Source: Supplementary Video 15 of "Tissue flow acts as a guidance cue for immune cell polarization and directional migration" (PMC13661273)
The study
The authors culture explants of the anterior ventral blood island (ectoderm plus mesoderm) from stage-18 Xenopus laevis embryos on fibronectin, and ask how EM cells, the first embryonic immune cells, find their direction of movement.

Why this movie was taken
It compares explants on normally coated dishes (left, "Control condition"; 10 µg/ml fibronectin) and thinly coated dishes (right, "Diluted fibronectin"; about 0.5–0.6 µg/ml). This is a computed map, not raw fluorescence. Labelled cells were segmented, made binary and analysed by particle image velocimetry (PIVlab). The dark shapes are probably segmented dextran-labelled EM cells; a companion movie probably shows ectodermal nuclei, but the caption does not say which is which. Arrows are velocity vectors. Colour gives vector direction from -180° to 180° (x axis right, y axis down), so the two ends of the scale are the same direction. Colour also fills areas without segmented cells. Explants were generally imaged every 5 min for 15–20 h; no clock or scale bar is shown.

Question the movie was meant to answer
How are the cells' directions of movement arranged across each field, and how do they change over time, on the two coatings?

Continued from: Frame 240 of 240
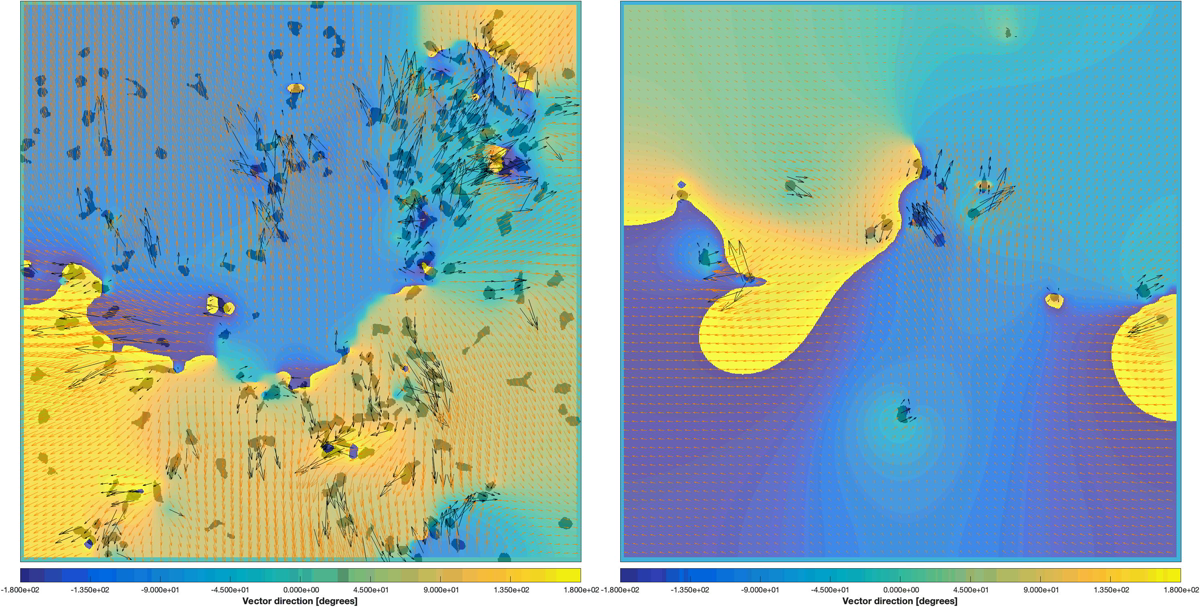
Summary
The explant's mesoderm supplies EM cells, the mapped objects; the companion movie maps a dense sheet of nuclei, almost certainly ectoderm, in what appear to be the same explants. No clock is shown; times assume 5 min per frame. Until about frame 56 (4.6 h), cells on both coatings became detectable and turned without lasting direction. By frame 86 (7.1 h), about forty control cells formed an incomplete ring, with outward order only intermittent. From about frame 105 (8.7 h), headings followed position consistently, and by frame 116 (9.6 h) about seventy cells nearly encircled a cell-poor centre. Order peaked at frame 137 (11.3 h). From about 116 to the end, cells kept moving outward at a steady pace, about one cell width per eight frames after frame 136. Detected cells levelled off near 170 from about frame 166 (13.8 h), the ring reached the field edges by 199 (16.5 h), and order weakened only moderately by 240 (19.9 h).

On diluted fibronectin, roughly ten to twenty cells kept reorienting without lasting radial order, but they did travel. Between about frames 86 and 169 the cluster shifted downward as a group; afterwards it loosened and its cells scattered to about twice their earlier spread or more.

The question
Control cells arrange their directions radially: upper cells head up, lower cells down, and side cells mostly outward. This order is unreliable before frame 90, settles around 105–116, is clearest at 137, and persists less tightly to 240. The right side orders last, and the upper rim loosens late. On diluted fibronectin, headings are mixed or briefly shared, often downward, and no radial arrangement lasts (86, 136, 161, 240).

The movie answers the descriptive question clearly for control and partly for diluted fibronectin, where few cells carry vectors and the fill is extrapolated. It compares one pair. The companion map adds that control ectoderm spreads radially throughout, whereas ectoderm on thin coating begins to spread, then shifts downward, tears and shrinks. Loss of EM order thus coincides with loss of radial tissue spreading, but direct effects of fibronectin on EM cells cannot be separated, and the map cannot identify the directional cue.

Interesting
1. Control EM cells move outward about three times faster than neighbouring ectodermal nuclei, so they are not simply carried; and the sheet spreads radially hours before EM headings do. Moderately confident in the speed difference, unsure of the cause of the delay. Spreading may give direction only once cells are free to move, or enough neighbours may be needed for repulsion, as collisions disperse Drosophila hemocytes (PMC4398973). Test by varying EM number and ectoderm separately, and by starting or stopping sheet spreading locally.

2. On diluted fibronectin, the EM cluster moves as fast as control cells but together, in the same direction as the shifting ectoderm. So thin coating may remove the direction rather than the movement. Moderately confident in the shared shift, because a stationary speck rules out stage drift; unsure whether cells are carried or guided. Test by tracking EM cells relative to the nuclei beneath them, and by placing EM cells from thinly coated explants beside ectoderm spreading on normal coating.

3. Control sectors seem to surge and lapse, but frame-to-frame changes show no rhythm and are about as large as expected from averaging independently turning cells. The outward bias looks continuous rather than pulsed, with moderate confidence. Test with faster imaging, membrane and actin reporters, and single-cell tracks.

